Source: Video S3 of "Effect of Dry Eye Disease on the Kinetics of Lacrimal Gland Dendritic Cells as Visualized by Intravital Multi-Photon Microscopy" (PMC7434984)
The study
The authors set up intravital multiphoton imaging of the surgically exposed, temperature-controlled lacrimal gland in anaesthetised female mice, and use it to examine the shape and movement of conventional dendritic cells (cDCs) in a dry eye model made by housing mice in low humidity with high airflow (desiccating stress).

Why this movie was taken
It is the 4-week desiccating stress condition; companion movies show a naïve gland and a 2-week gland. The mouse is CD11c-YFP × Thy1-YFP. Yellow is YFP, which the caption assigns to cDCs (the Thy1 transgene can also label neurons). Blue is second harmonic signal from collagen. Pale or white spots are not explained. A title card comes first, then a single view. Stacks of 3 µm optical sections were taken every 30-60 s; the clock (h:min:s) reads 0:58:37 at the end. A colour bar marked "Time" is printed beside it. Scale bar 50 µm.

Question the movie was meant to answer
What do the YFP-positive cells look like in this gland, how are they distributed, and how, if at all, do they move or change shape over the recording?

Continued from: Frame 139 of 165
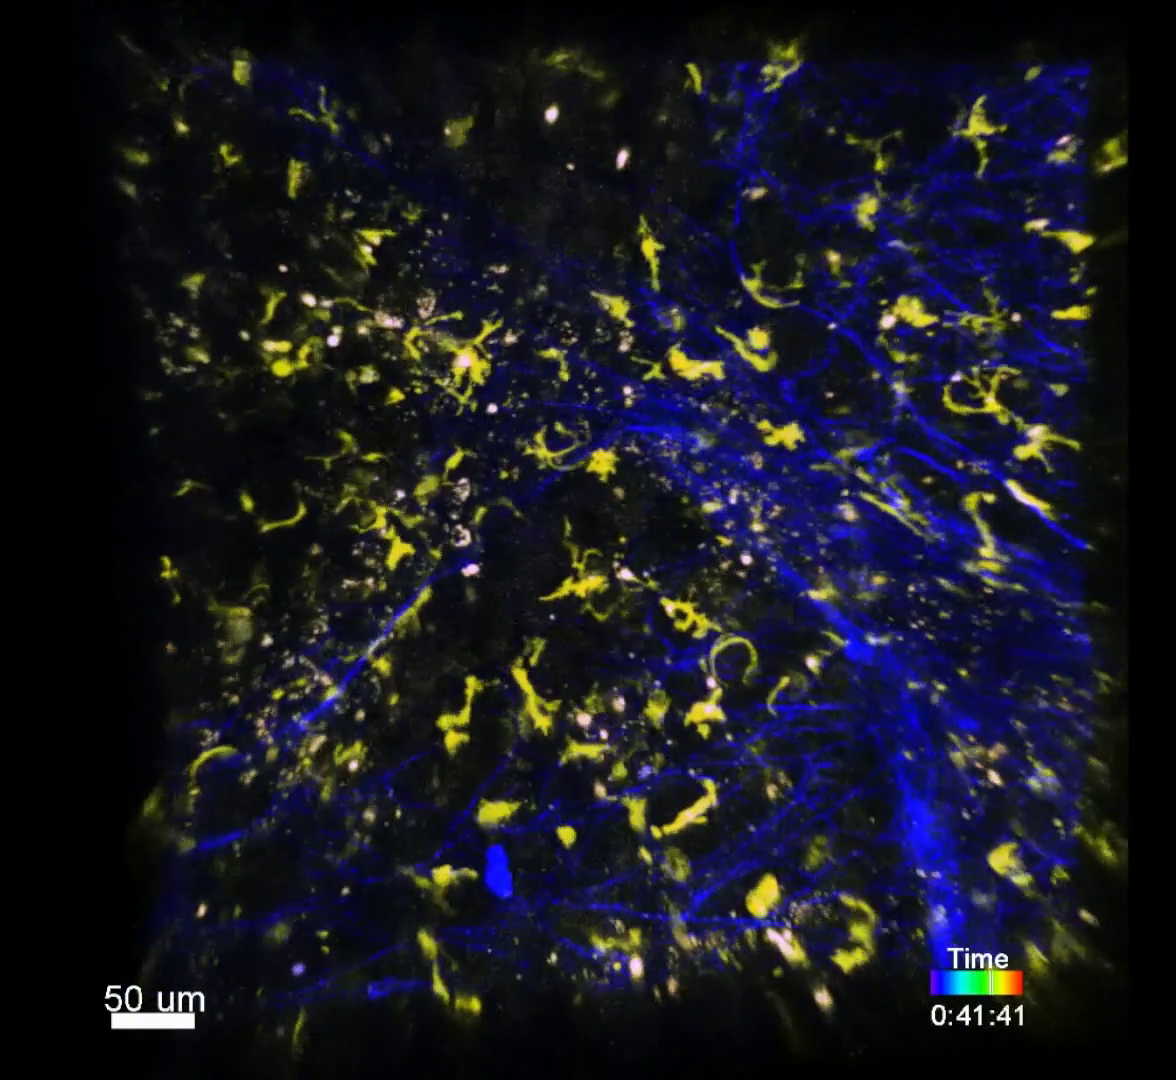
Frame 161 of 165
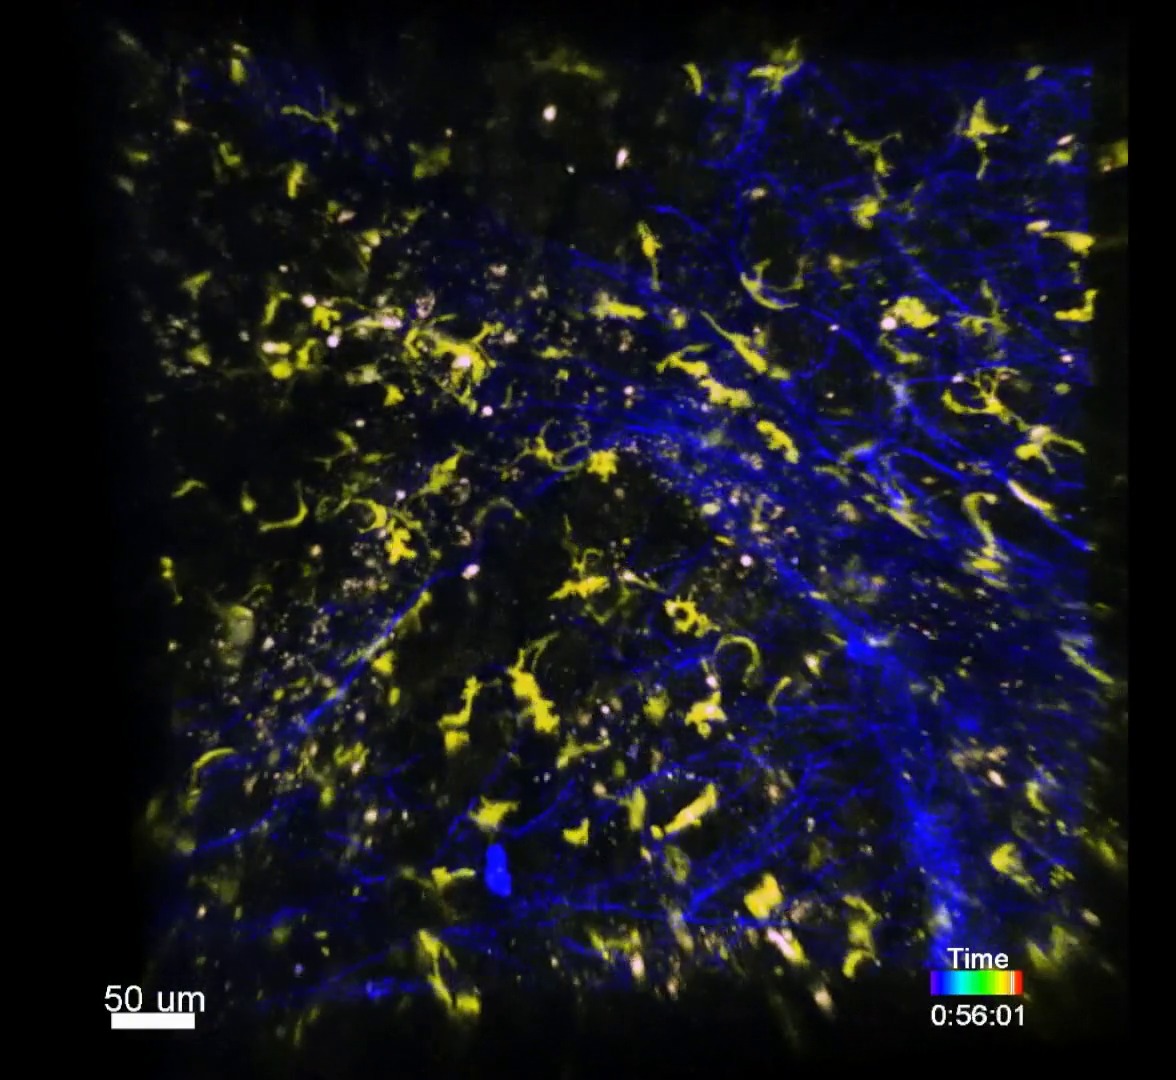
The YFP-positive cells beside the central collagen band are now reshaping more than they travel. The profile that surfaced earlier stretches into a slim form that, with its thin tail, reaches 60-70 µm at about 48-51 minutes and then shortens to about 50 µm by 56. Its middle neighbour spreads into a long, two-lobed profile, either one extended cell or two touching; the crawler that seemed to join it earlier makes two more likely. The lower cell pulls in its side branches by about 48 minutes and elongates along the band, yet ends within about 5 µm of its start, so its earlier slow crawl has largely paused. The shared alignment suggests collagen guides these probably actin-driven extensions.

In the lower gland, the long profile made by two meeting cells thickens from about 48 minutes, gaining roughly a third in area with little change in length, and by 56 minutes carries several short processes. The cells may be spreading against each other, or more of them may have come into the sampled depth.

Near the far collagen strands, the looped cell draws its arm back and opens again while its body stays put. The arc-shaped and most other branched cells remain anchored. New profiles in the crowded region are not firm evidence of recruitment, because collagen strands also come into view in the upper gland, suggesting further depth change.

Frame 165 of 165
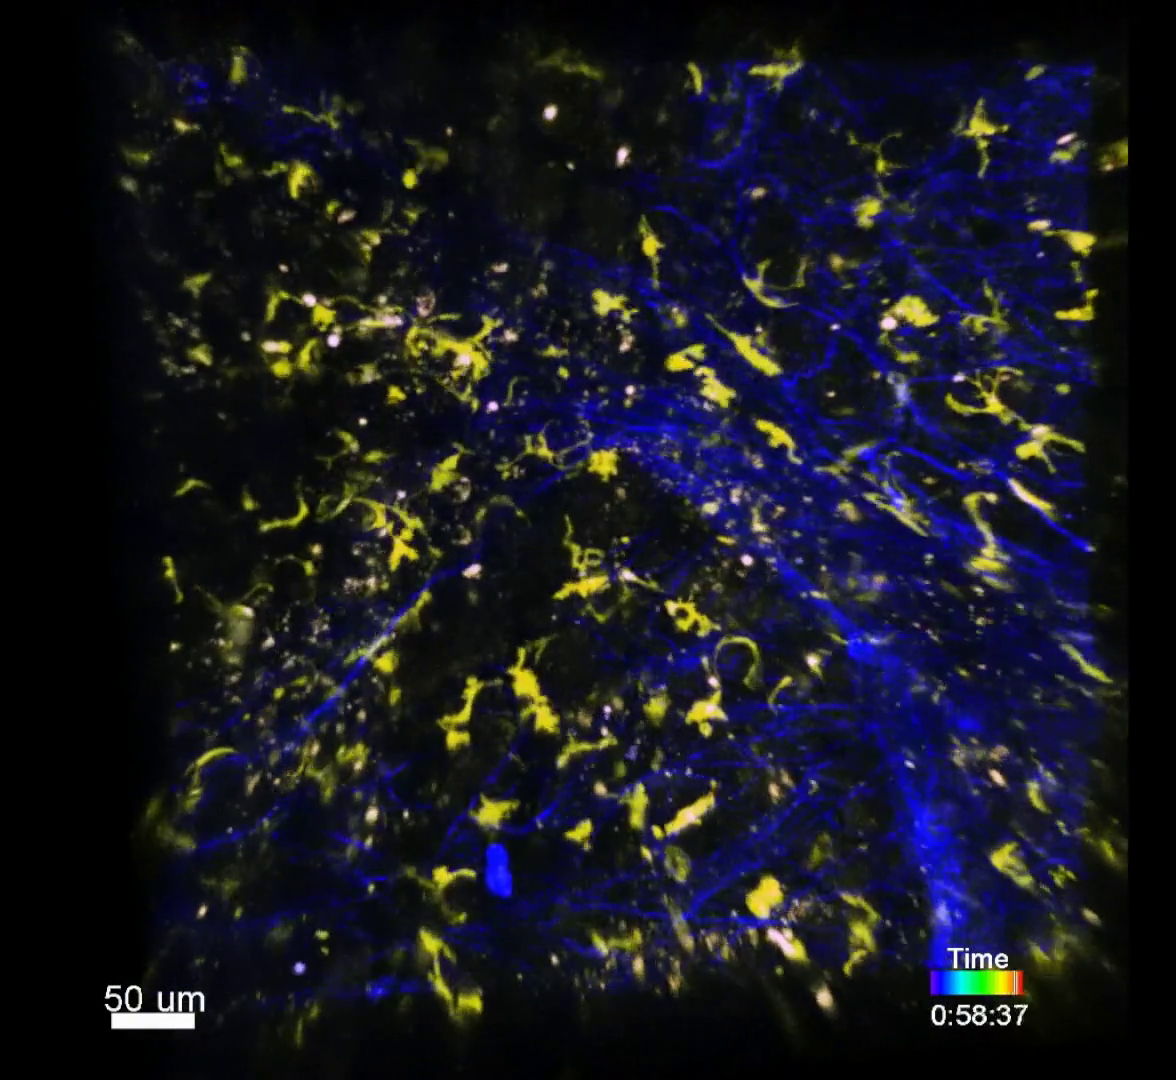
In the last two and a half minutes, the YFP-positive cells beside the central collagen band keep reshaping with little net travel. By 57 minutes the two-lobed profile has pushed out a longer, curved arm. By the final time point the arm has shortened and a narrow gap divides the lobes, which favours two cells in contact over one extended cell, though a thin link outside the sampled depth remains possible. Their upper neighbour changes from a flattened bar to a compact, short-branched body. Form changing within about a minute fits rapid actin turnover in the cell's cortex and processes.

The slim cell beside them and the arc-shaped and branched cells hold their positions. Over nearly an hour, then, this gland's cDC-like population is mostly resident, with a minority that probes, makes apparent contacts and occasionally crawls, usually at about 1-2 µm/min and once at about 3.5 µm/min. Depth drift leaves emigration and recruitment unresolved, and any effect of desiccating stress needs comparison with the naïve and 2-week glands.

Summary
In the lacrimal gland, acini secrete tear fluid while stromal immune cells monitor the tissue. After four weeks of desiccating stress, this gland holds many YFP-positive cells, probably mostly cDCs with perhaps some CD11c-expressing macrophages. Branched, compact and arc-shaped cells lie among collagen strands, and some curve around spaces of acinar size.

Most cells stay anchored from 0:00 to 0:58:37, consistent with local tissue sampling; one near the far collagen strands curls an arm into a loop by 14-18 minutes and opens it again by about 48. A minority beside the central collagen band travels and reshapes. One cell there crawls about 27 µm in the first nine minutes, close to 3.5 µm/min, packs against a neighbour and by 22 minutes has probably moved on to a second. Another creeps about 30 µm along the band between 18 and 42 minutes, then largely pauses. In the lower gland, a third moves 15-20 µm between 18 and 27 minutes, about 2 µm/min. Actin-driven protrusion and retraction probably underlie these changes. On the crowded side, cells and collagen fade together, so depth drift explains many apparent losses there.

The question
The movie answers this partly. Form and distribution are clear: frames 75 and 77 show a mixed, uneven population, densest in one stretch and often moulded around rounded spaces. The same branched and curved cells recur in frames 77, 103, 139 and 165, showing that most hardly travel. Frames 77-91 hold the fastest crawl, and frames 103-139 the slower ones. In the companion movies, the naïve gland's cells are also branched and mostly stay in place, whereas many cells in the 2-week gland are visibly rounder; this 4-week view looks closer to the naïve one in cell shape. Each condition is shown by a single movie, in different volumes, so this cannot establish a recovery or an effect of stress on density or motility. Depth drift leaves recruitment, emigration and some shape changes uncertain, and YFP alone cannot confirm that every cell is a cDC.

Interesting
1. Arc- and ring-shaped cells may wrap acini, giving them a broad surface for sampling epithelium. One ring-shaped cell covers a little over half of a circle about 24 µm across and keeps that hold through the hour, which suggests a stable association. The wrapping is moderately likely. Labelling epithelium and basement membrane during imaging would test this.

2. Crawling and reshaping are most obvious beside the central collagen band, where cells often align with it. A second cell surfaces at 30-42 minutes close to where the first crawler set out. Collagen, or an unseen vessel within the septum, may guide a more mobile subset. Confidence is moderate for alignment and low for cause. Labelled vessels, drift-corrected 3D tracking relative to fibres, and subset markers could separate these.

3. Moving cells tend to end against other cells: the first crawler meets two neighbours in turn, and two lower-gland cells meet by about 31-33 minutes and form one long profile that persists to the end. This may be sustained contact, perhaps for communication, but overlap in depth is possible. Confidence is low. Two-colour mosaic labelling and finer optical sections would show whether their membranes touch.

